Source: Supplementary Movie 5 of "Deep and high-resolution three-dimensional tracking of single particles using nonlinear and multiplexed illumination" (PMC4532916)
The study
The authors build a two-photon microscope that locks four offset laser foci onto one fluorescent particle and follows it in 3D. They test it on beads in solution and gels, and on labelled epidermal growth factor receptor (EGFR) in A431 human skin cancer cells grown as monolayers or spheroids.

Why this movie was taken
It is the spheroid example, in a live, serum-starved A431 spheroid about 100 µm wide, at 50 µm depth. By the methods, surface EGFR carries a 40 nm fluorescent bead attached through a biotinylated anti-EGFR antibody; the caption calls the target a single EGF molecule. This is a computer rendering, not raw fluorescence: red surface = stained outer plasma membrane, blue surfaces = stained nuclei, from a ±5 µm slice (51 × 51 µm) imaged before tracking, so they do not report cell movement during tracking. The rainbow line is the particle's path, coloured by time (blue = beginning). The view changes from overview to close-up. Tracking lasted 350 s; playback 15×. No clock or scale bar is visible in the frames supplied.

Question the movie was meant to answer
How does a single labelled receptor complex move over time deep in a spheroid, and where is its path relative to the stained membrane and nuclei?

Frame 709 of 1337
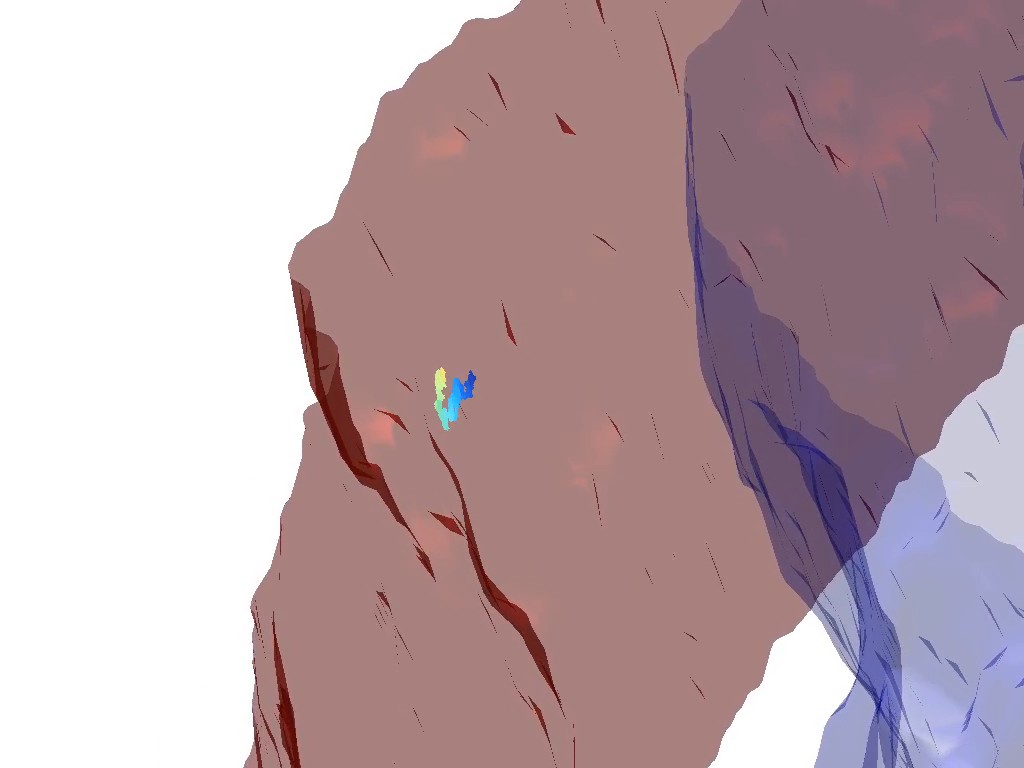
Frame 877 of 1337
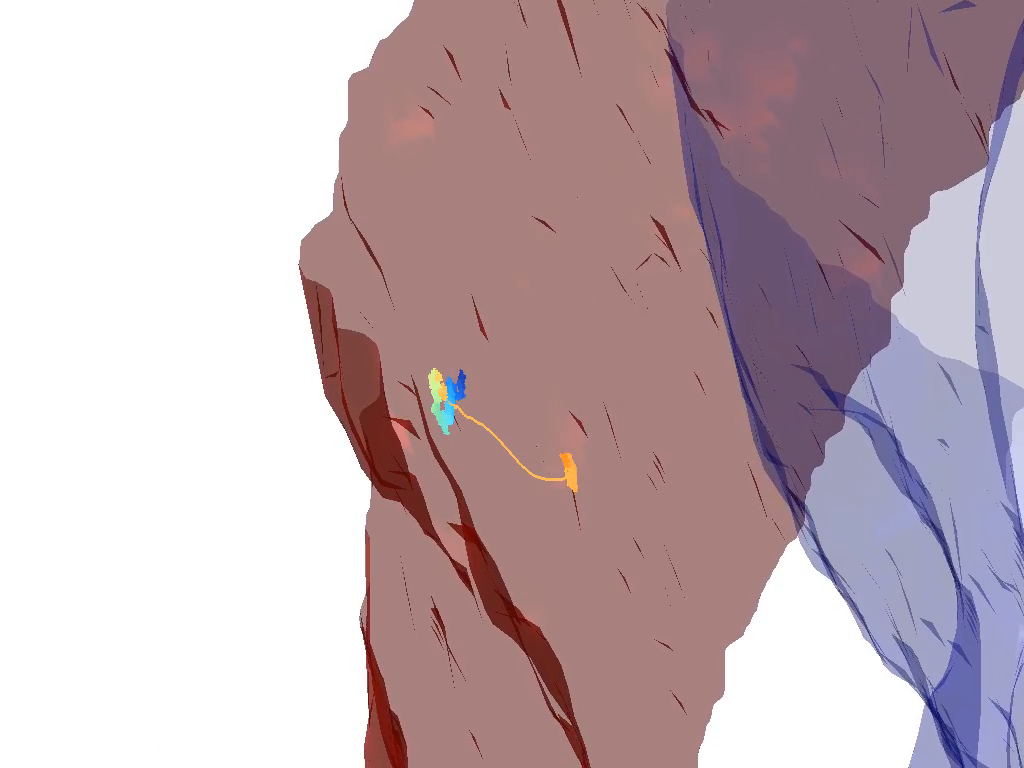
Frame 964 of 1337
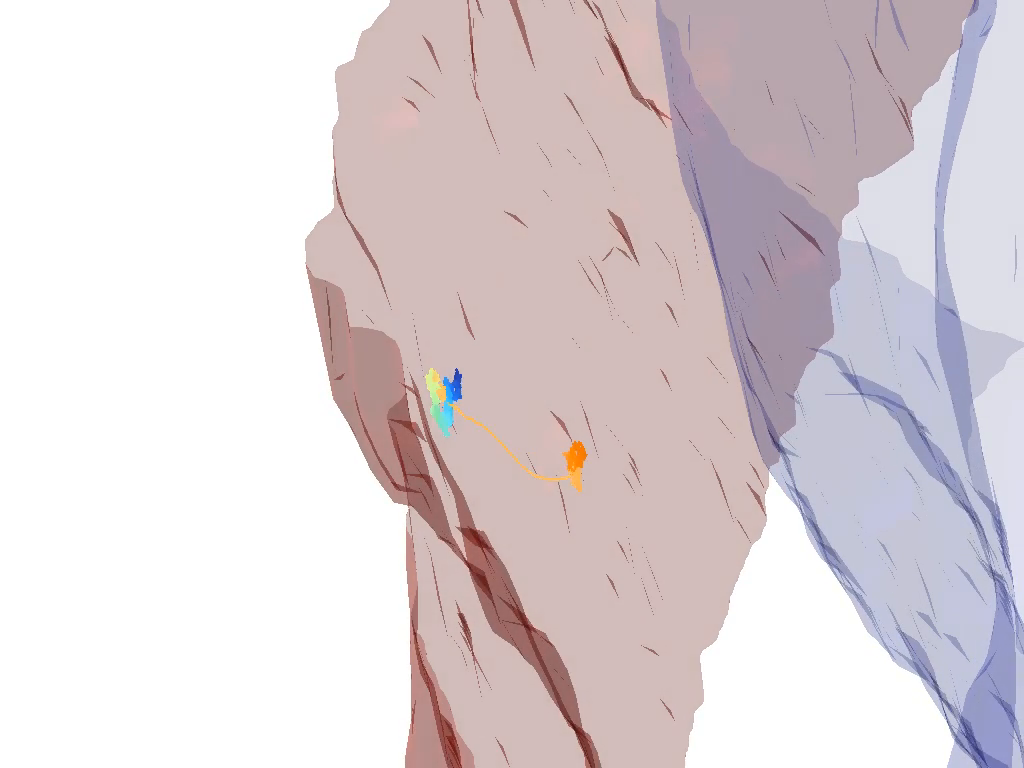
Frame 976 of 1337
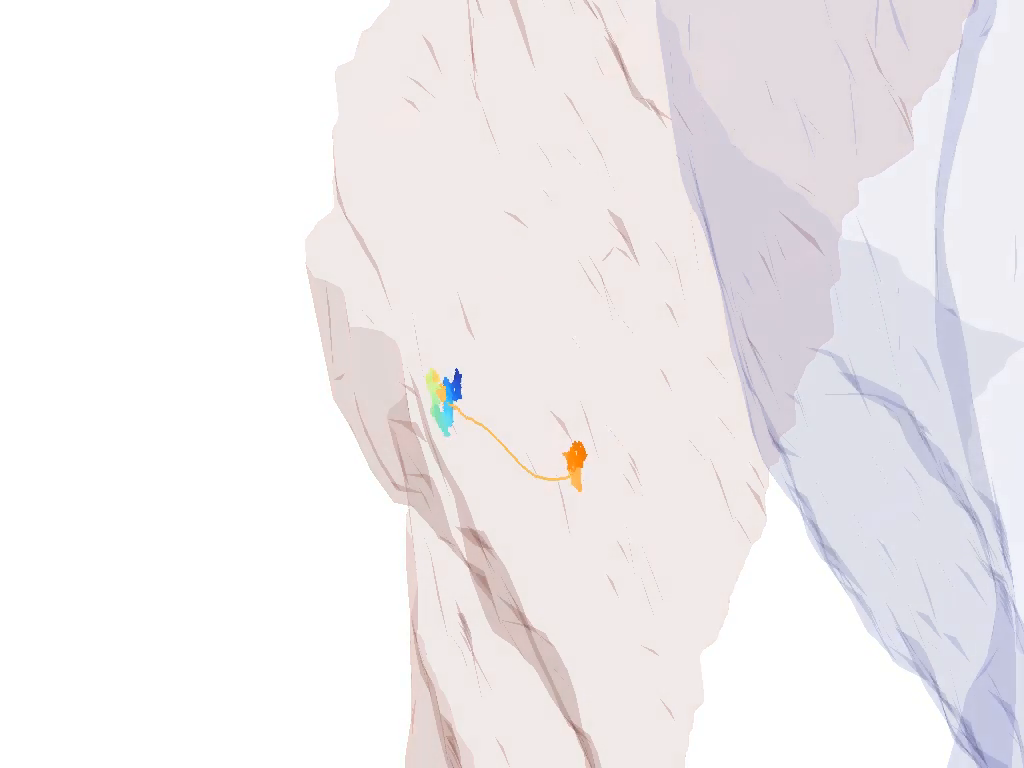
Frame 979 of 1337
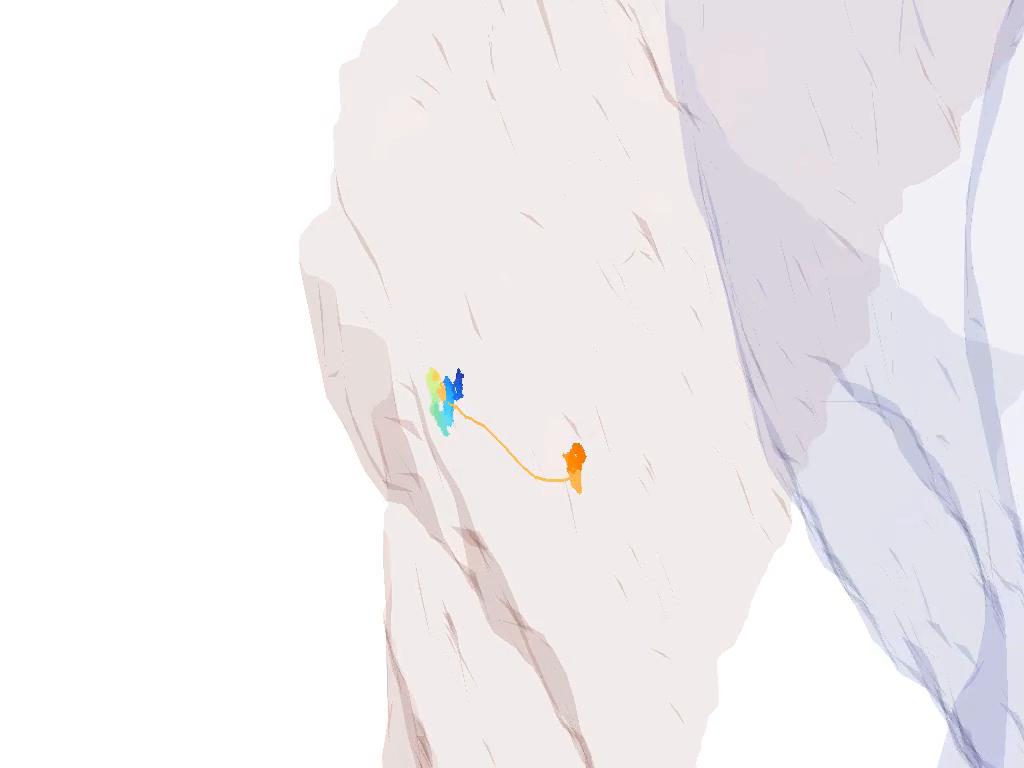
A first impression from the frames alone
An abrupt switch from minutes of slow wandering to one fast, curved inward run. The frames show a compact wandering cluster at 763, and by 802 a single smooth line to a new cluster. My earlier notes place nearly all of the line within about six frames, roughly 2 s if 350 s is spread over the drawn track. Nearly edge-on views put the first site in the stained membrane layer and the second on its inner side. In other work, motor-driven early endosomes move at about this speed (PMC3167862). Endosomal carriage is inference: uptake is not seen, and re-locking onto another bead could give the same geometry.

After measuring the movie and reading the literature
Published fast inward jump of a tagged receptor
In one recorded track, a growth-factor receptor tag that wandered for about four minutes in the outer membrane layer of a tumour spheroid moved about 1 µm inward in about half a second, and the paper's Figure 4 already marks, times and interprets this same event.

What cannot be tested comes first: no photon-count trace, endosome or microtubule label, or motor inhibition exists for this track, so the cause of the movement is inferred.

The movie follows one bead-labelled EGF receptor complex at the edge of a live A431 spheroid. For most of the track it stays in a small cluster inside the stained outer layer. The cluster is alone at frame 772; by 775 a curved line runs inward from it and by 778 the line reaches a new site. Newly drawn track typically extends 2 px per decoded step, but 118 px at this one; the next largest, 12.6 px, is the end of the same run. Near-edge-on views place the first site within the red layer and the second on its nuclear side.

The source paper reports exactly this. Figure 4 marks the start as point 1 and gives 2 µm/s for 0.5 s over 1 µm after 250 s of slow movement. The movie legend calls it internalization. The first reader's 2 s is an upper bound set by frame spacing.

The pattern occurs in 1 of 2 other movies. In the monolayer movie the same measure gives 89 px in one step against a next largest of 16 px. The 90 µm deep spheroid movie shows no such line by eye and is presented as slow transport.

The likeliest cause is an endocytic carrier moved by a motor. EGF was added to start uptake. Early endosomes in other cells make long passages at 1-2 µm/s, with dynein behind most long inward ones, and EGF-quantum dots move fast along microtubules in A549 cells.

The main rival is loss of lock and capture of another bead. It is not excluded: many tagged spots can sit in one cell. It is disfavoured because locking is stated to take about 100 ms on fixed beads, the run lasts about 500 ms, and 0 of 30 azide-and-cold trajectories showed a fast mode. That control is imperfect, since blocked uptake also removes internal beads. A bridged gap is unlikely because points are joined without processing.

Two points cut against a tidy account. Figure 4e has a second, unlabelled spike near 92 s with no matching displacement that I could find. The legends disagree on whether the track starts on the membrane or inside the cell, which a thresholded surface cannot settle. Neither makes the finding new. The recorded event is real, its biological cause probable, and it is already published.

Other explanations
1. Loss of lock and re-locking on a second bead: about 15%, not excluded. For: two clusters joined by one line; no count trace for this track; many tagged spots per cell after EGF in monolayers, and some spots without the antibody (Supplementary Fig. 9); bead brightness varies from about 200 kHz to 1.1 MHz, so aggregates occur. Against: locking is stated to take about 100 ms on fixed beads in agarose while the run is stated to last 0.5 s; beams are offset about 500 nm laterally but the move is about 1 µm; 0 of 30 azide tracks show a fast mode. The azide test is weaker than it looks, because blocked uptake also removes internal beads to re-lock onto.
2. A line bridging missing samples, or smoothed rendering: about 3%. For: a very smooth line. Against: points are said to be simply connected, and usual wander per step is only a few px, so half a second leaves little room for visible wobble.
3. Cell or spheroid shift, or microscope jolt: about 2%. For: surfaces were imaged beforehand and cannot show it. Against: inward, no return, similar run in Movie 4, none in 30 inhibited tracks.
4. Real movement of a carrier already inside the cell at the start: compatible with the best explanation. The Fig. 4 legend says the track begins inside the cell, the movie legend says on the plasma membrane; a thresholded surface cannot decide.

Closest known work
Nearest: PMC4532916 (source, opened): the identical event, plotted, timed and read as internalization; the passages read do not name motor or carrier. Nothing is left as new.
PMC3167862 (opened in passages): GFP-Rab5 early endosomes, colocalizing with briefly internalized EGF, longest passages at 1-2 µm/s, dynein for 85-98% of long inward translocations. Same speed and direction; differs in HeLaM/RPE monolayers, labelled endosomes and direct dynein tests.
PMC3447934 (opened in passages): EGF-quantum dots in A549 cells, high-speed movement along microtubules reduced by paclitaxel. Same receptor and a fast phase; differs in cell type and in following many vesicles per cell.
The source's reference 40 for transport modes was not opened.

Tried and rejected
Wide-crop growth tracking in Movies 4 and 6: false hits; replaced by a tight crop that works in the main movie and Movie 4. Movie 6 judged by eye only. Head tracking by lowest hue after frame 775: fails, the whole line has one colour. Search for a movement matching the 92 s spike: none seen, though a brief step inside already drawn track would be hidden. Reading the slow phase as travel at 0.17 µm/s: the azide track averages 0.2 µm/s for 600 s but is displaced only about 600 nm, so such values look mostly like localization wobble. Searches found no follow-up paper on these trajectories and missed the likely earlier 3D receptor-tracking paper.

